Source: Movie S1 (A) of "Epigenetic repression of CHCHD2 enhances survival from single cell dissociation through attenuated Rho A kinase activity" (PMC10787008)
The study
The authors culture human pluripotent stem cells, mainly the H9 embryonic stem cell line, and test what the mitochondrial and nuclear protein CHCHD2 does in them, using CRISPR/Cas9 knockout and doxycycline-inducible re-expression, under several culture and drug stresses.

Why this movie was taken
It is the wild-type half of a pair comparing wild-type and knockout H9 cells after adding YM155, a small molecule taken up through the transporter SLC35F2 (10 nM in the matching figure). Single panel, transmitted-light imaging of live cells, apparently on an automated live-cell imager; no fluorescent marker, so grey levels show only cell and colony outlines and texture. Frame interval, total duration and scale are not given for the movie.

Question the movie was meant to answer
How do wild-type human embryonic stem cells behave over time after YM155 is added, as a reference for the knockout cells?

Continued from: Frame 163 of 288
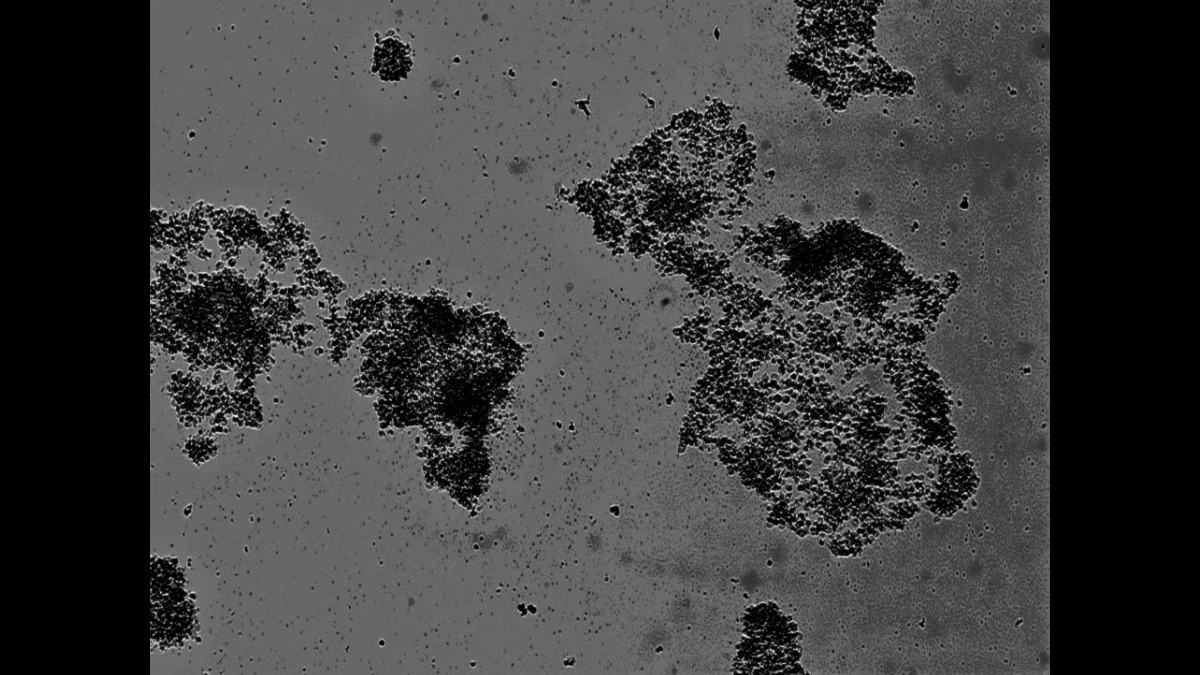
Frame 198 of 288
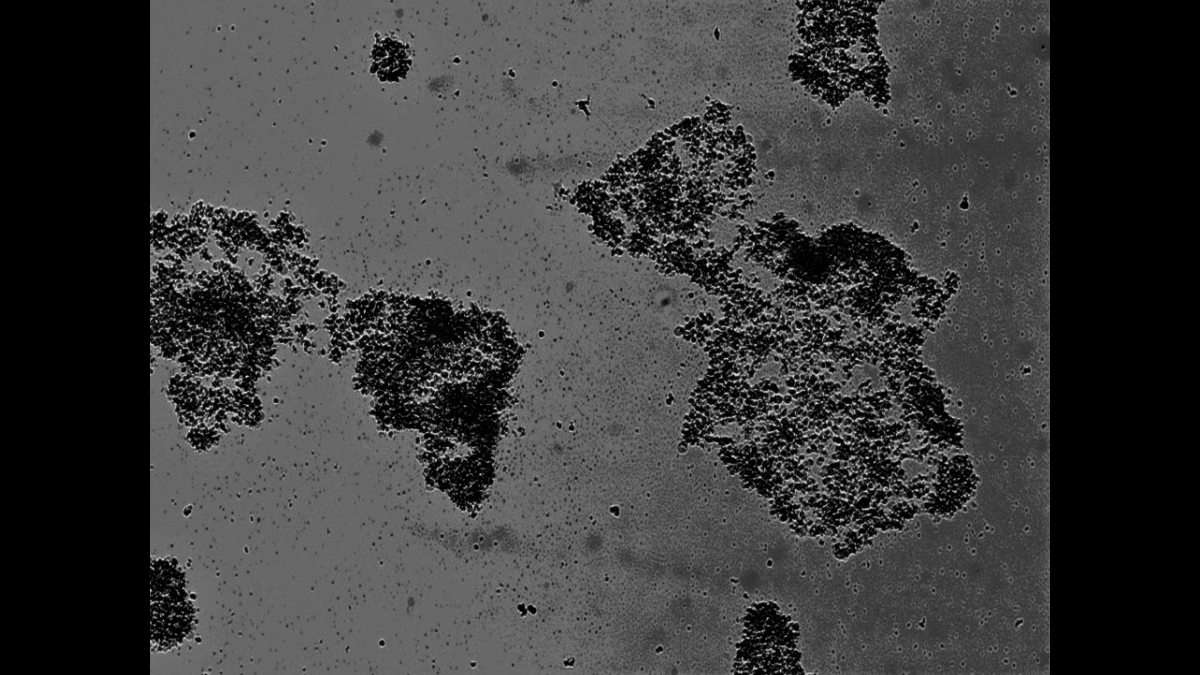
The wild-type colonies are now mostly remnants of rounded cells, with little coordinated movement left. Their main outlines hold almost still, and no flat epithelium or spreading rim returns, so any survivors are too few or too damaged to rebuild a sheet during this interval. The dense heaps in the left colony and the large colony's upper-left lobe loosen, and rounded cells partly fill some bare gaps in the large core. This fits cells settling as tension and junctions fail, though slight swelling of dying cells could also contribute.

Collapse is not entirely passive, however. The upper-right colony's projecting arm draws in steadily to a short stub, and the small cluster below the left colony moves back against it, so the earlier separation was not lasting. Some cells probably remain mechanically linked, through residual actomyosin contraction or elastic recoil as anchors release. Shape alone cannot establish whether these cells are still alive.

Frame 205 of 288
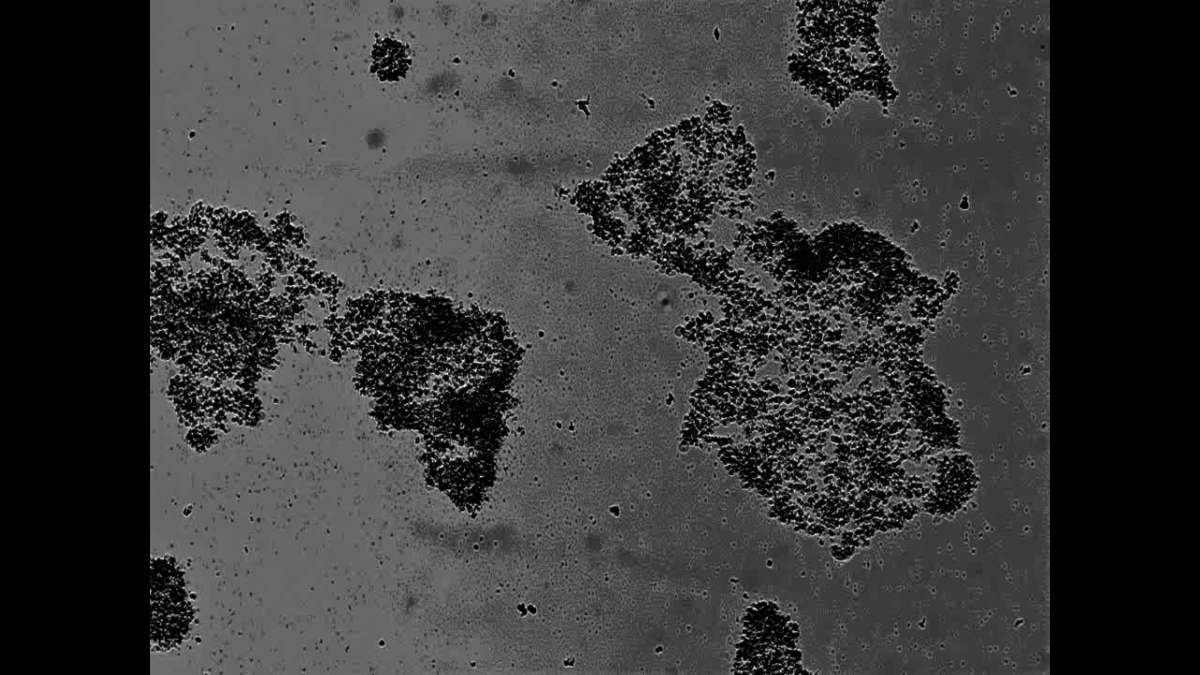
The wild-type colonies have reached a near-standstill, with rounded cells holding their places and no sign of a living sheet re-forming. The large colony's bare gaps, the loose strands across the old bridge and the dense heap in the middle colony all persist almost unchanged. Dying cells are therefore probably held by residual junctions, matrix and sticky debris rather than by active adhesion and contraction, though a few survivors inside the clumps cannot be excluded. The uneven background shading changes, so small differences in colony darkness say nothing about cell state.

Movement is limited to the edges. The upper-right colony's stub pokes slightly outward again, and the lower colony spreads a little at its right side. These shifts are small and local, so loosening or settling of cells explains them better than renewed migration. The stub's reversal also suggests that its earlier retraction was not sustained contraction.

One exception is a thin, flat cell with pointed processes that holds the dish just beyond the left tip of the large colony's upper-left lobe. It keeps its grip while its rounded neighbours do not, so at least one probable survivor remains, but it rebuilds nothing.

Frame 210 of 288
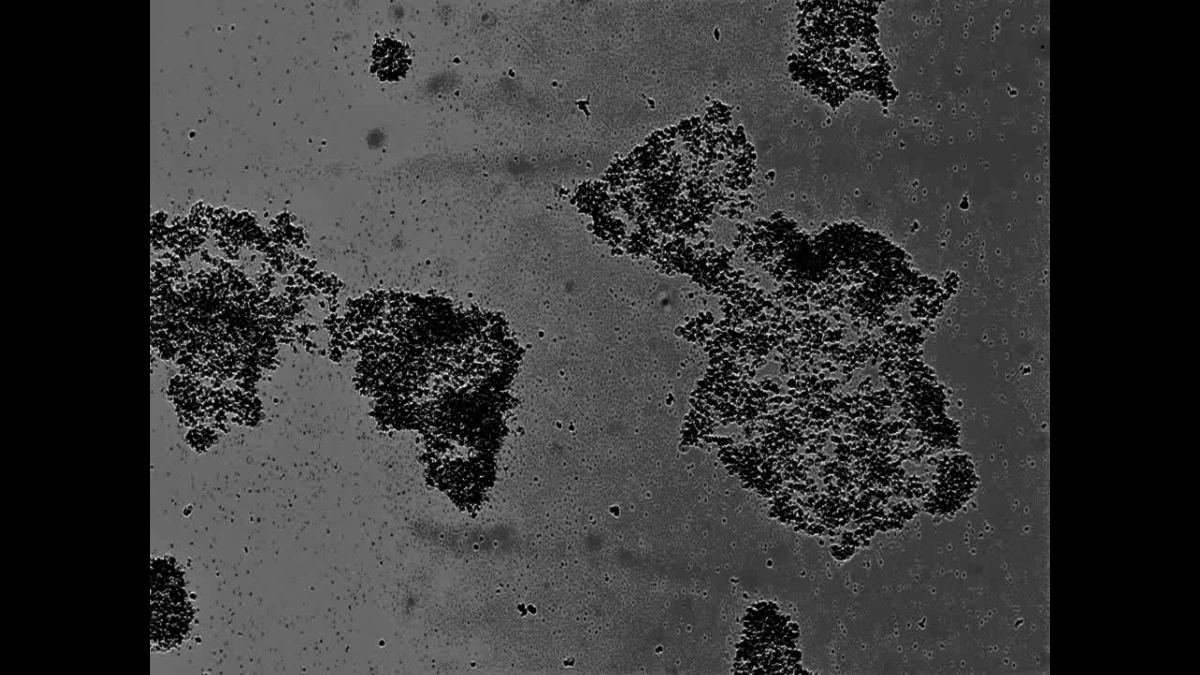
The wild-type colonies cannot show any change here, because these frames repeat a single captured image and no time passes for the cells. The stillness of the rounded cells, the gaps in the large colony, the strands over the old bridge and the upper-right stub therefore says nothing about force generation or adhesion.

What the image does show is the state already reached: rounded cells standing in separate clumps on bare dish, with no continuous epithelium between them. In other work, apoptotic cells that are not cleared by phagocytes eventually lose membrane integrity, but without a viability dye this movie cannot show how many of these cells have reached that stage.

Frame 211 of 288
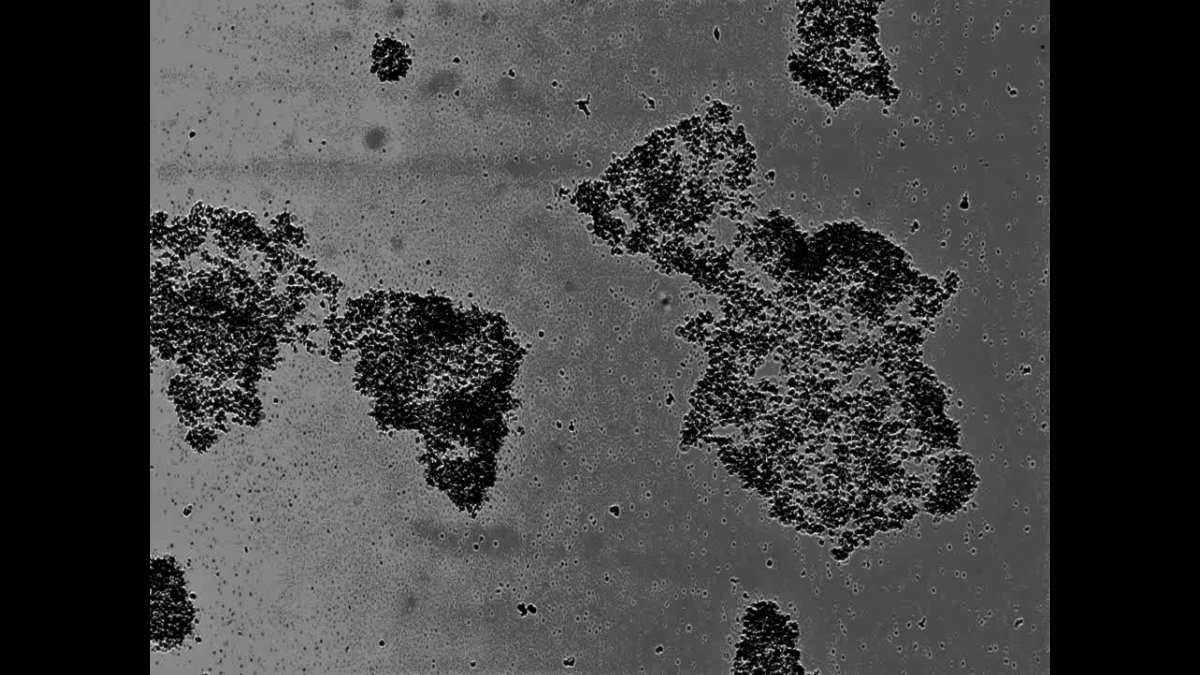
The wild-type colonies barely change over this imaging step: the rounded cells in the left and middle colonies, the loose strands across the old bridge and the small cluster below the left colony all keep their places. The bare dish around them looks brighter and grainier, but this is a shift in background shading, so it should not be read as cells breaking up and releasing fragments.

Although the frame numbers differ by only one, a new image was captured here, so this is a full sampling interval. No clump detaches and no strand snaps in that time, and the flat cell beyond the upper-left lobe still holds its processes on the dish. Active force generation has therefore probably stopped in nearly all cells, while residual junctions and matrix hold the remains in place.

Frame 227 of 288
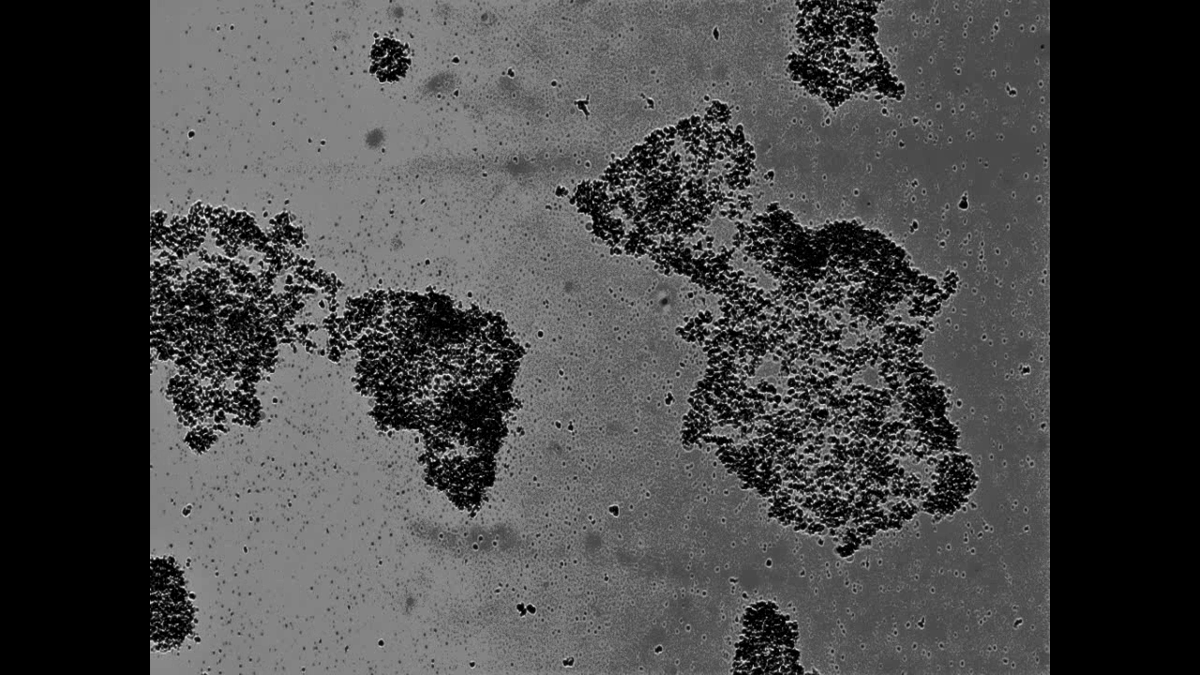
The wild-type colonies remain collapsed, but a late survivor now lets go. Just beyond the left tip of the large colony's upper-left lobe, the thin, star-shaped cell still holds pointed processes on the dish in the first new image of this interval, then within one imaging step rounds into a compact dark body joined to its rounded neighbours. It is probably losing its integrin grip as actomyosin contracts, perhaps through delayed YM155-induced apoptosis; passive detachment is possible, and mitotic rounding seems less likely but cannot be excluded yet. Death here is therefore not fully synchronous.

Elsewhere, the rounded cells and gaps barely move. The large colony's bottom tip draws in slightly, while the upper-right stub extends further and the lower colony's right edge extends a little. Such small, opposing shifts fit local settling or residual tension, with no sign that survivors are rebuilding a sheet.

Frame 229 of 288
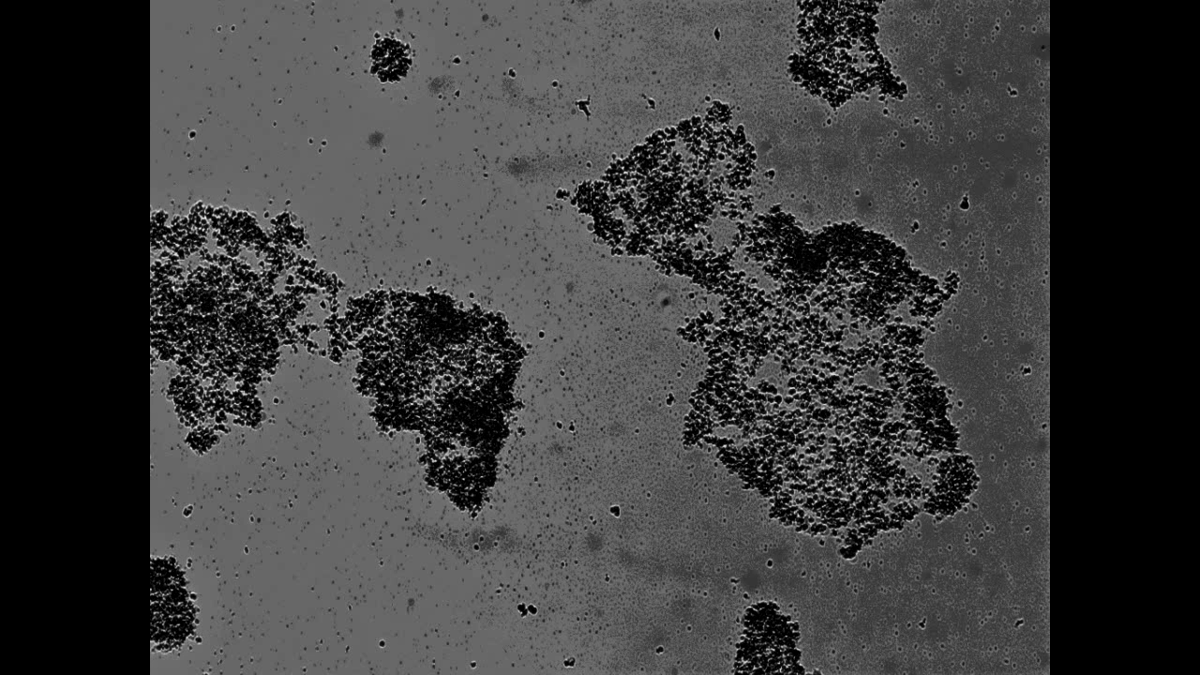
The wild-type colonies barely change over this imaging step. Rounded cells in the left and middle colonies keep their places, the strands across the old bridge neither shorten nor snap, and the small cluster below the left colony stays against it. The darker background is a shading change, so it says nothing about cell condition.

The late-rounding cell beyond the large colony's upper-left lobe has not visibly respread. That fits lasting loss of grip, probably through death, but a single step is too little to exclude a brief mitotic rounding. The two isolated pointed bodies above that lobe have lain there with nearly the same outlines since before the sheets collapsed, so they are debris or long-dead cells, not survivors of the drug. Within the clumps, residual junctions and matrix probably still hold the cells, with no sign of a sheet re-forming.

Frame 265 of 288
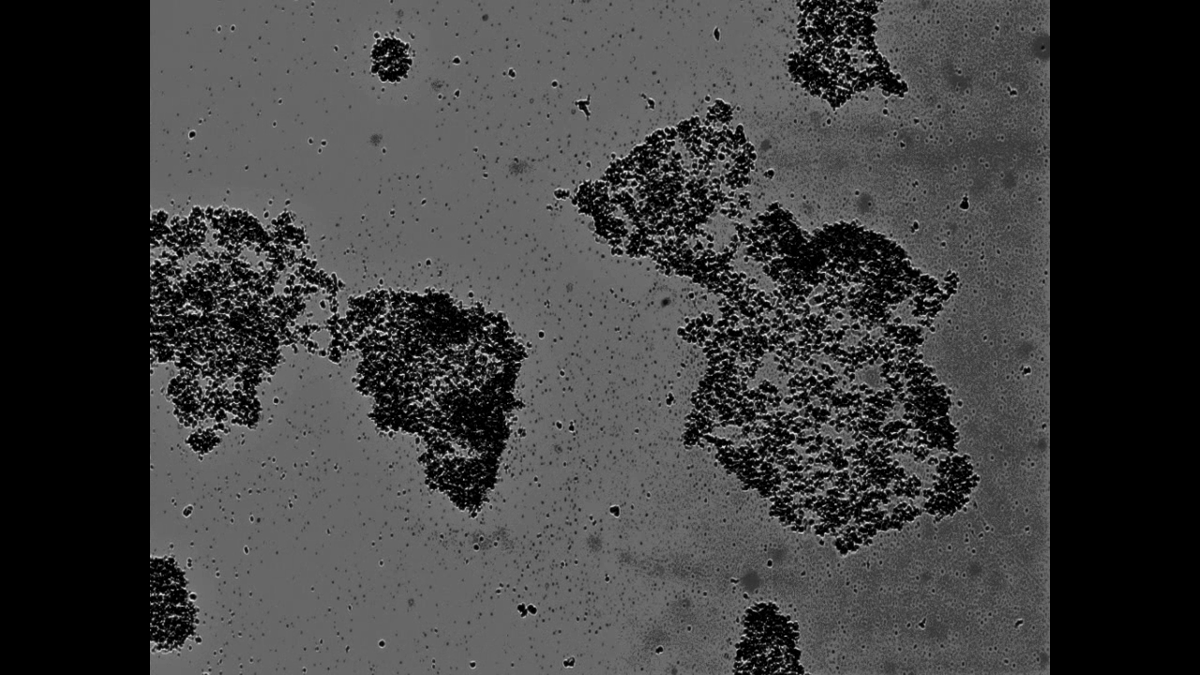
The wild-type colonies have settled into a nearly fixed end state, with no sign of recovery. Across these six imaging steps the large colony's gaps stay open, the strands over the old bridge persist and no flat rim of spreading cells re-forms. Each new image resembles the last more closely than before, so the remaining motion is dying away.

The late-rounding cell beyond the upper-left lobe never respreads, which makes mitosis less likely and favours death or lasting loss of grip. On the same lobe's lower-left rim, a rounded cell that stood out as a dark-edged disc fades into a pale, flattened ghost. A dying cell that loses membrane integrity and leaks its contents would lose optical density in this way, so some of the remains are probably passing into secondary necrosis, although no dye confirms it.

Only small movements remain: the cluster under the left colony becomes slightly more compact and distinct from it, the upper-right arm stays at its regained length, and the large colony's bottom tip shifts a little. Dying cells shrinking or residual links relaxing could explain this without active contraction.

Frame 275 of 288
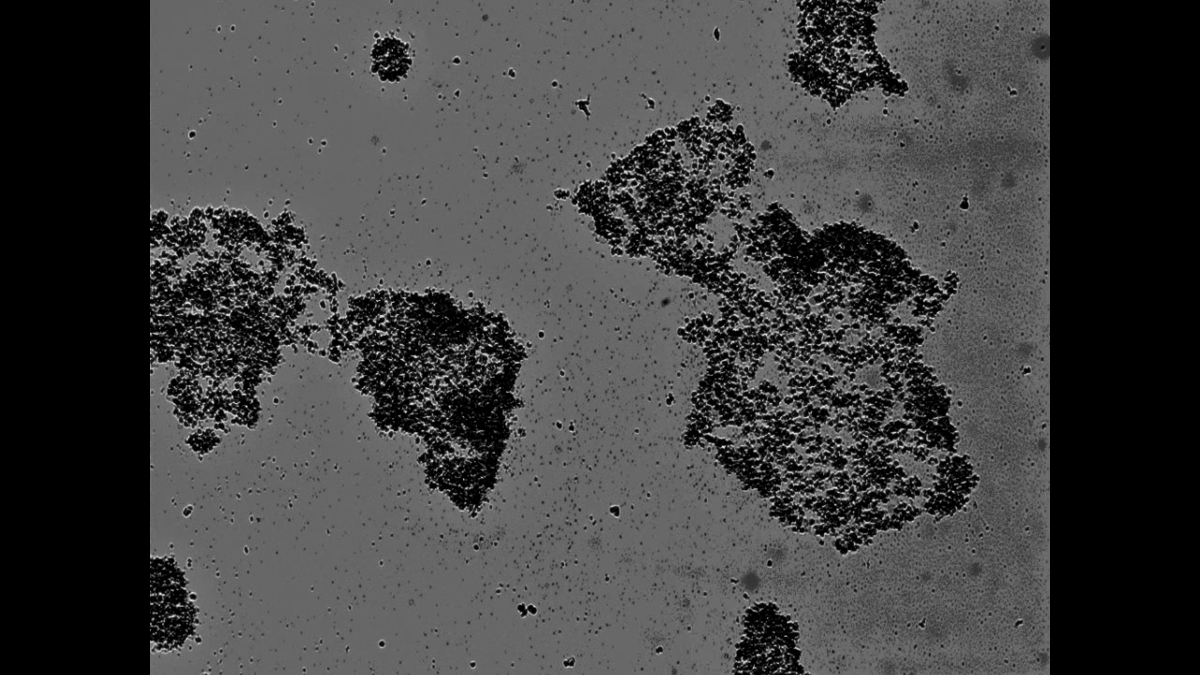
The wild-type colonies did not visibly change over this imaging step, so the collapse appears to have reached its end. In the large colony, rounded cells keep their positions around gaps that neither close nor widen, and the dense lobe at its lower right neither loosens nor sheds cells. The bottom tip and the cluster under the left colony, among the last places to shift, now hold still as well, which suggests that the residual tension or settling behind those movements has largely run out.

The late-rounding cell beyond the upper-left lobe remains rounded, further supporting death or lasting loss of grip over mitosis. Residual matrix and junctions probably hold the remains in place. Stillness alone cannot exclude a few living cells inside the clumps, but none is spreading or rebuilding a sheet.

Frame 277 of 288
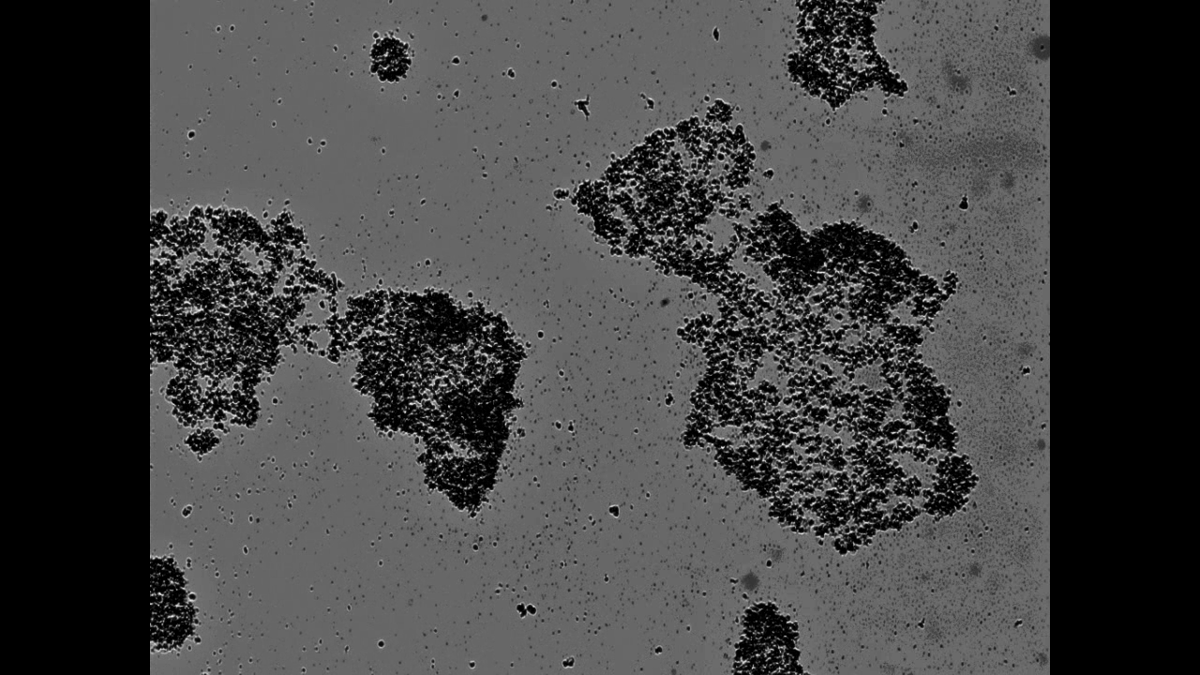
The wild-type colonies did not visibly change over this imaging step. In the large colony, the rounded cells, the gaps between them, the dense lower-right lobe and the bottom tip all keep their form, and the strands across the old bridge neither shorten nor break. The grainy background beside the large colony looks paler, but this is a shading change and does not show that debris has cleared or that cells have altered.

A new image was captured here, so this counts as another full interval of stillness and supports a collapse that has run its course: no clump lifts off and no cell flattens back onto the dish. Residual junctions and matrix are probably still holding mostly dead cells in place, though without a viability marker a few quiet survivors inside the clumps remain possible.

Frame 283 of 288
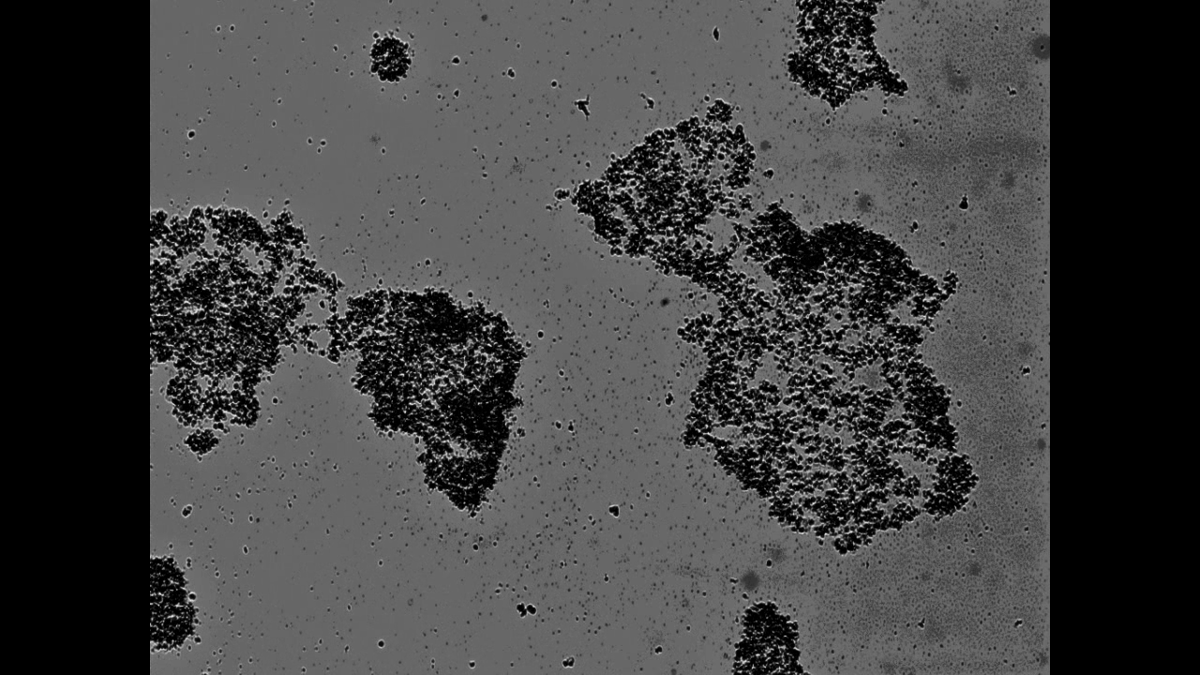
The wild-type colonies did not visibly change over this interval, so the collapsed state is holding as the movie nears its end. In the large colony, the rounded cells keep their places around the same gaps, and the lower-right lobe and bottom tip keep their form. The strands over the old bridge, the cluster under the left colony and the rounded cell beyond the upper-left lobe are also unchanged. The darker, grainier dish to the right of the large colony appears abruptly in the last frame and is a shading change, so it does not show cells releasing fragments.

With no cell probing the bare dish, active actin remodelling has probably ceased in nearly all cells, and residual junctions and matrix passively hold the remains. For the comparison with the knockout, the informative wild-type features are therefore the earlier onset and inward spread of rounding; this static endpoint cannot show differences in timing.

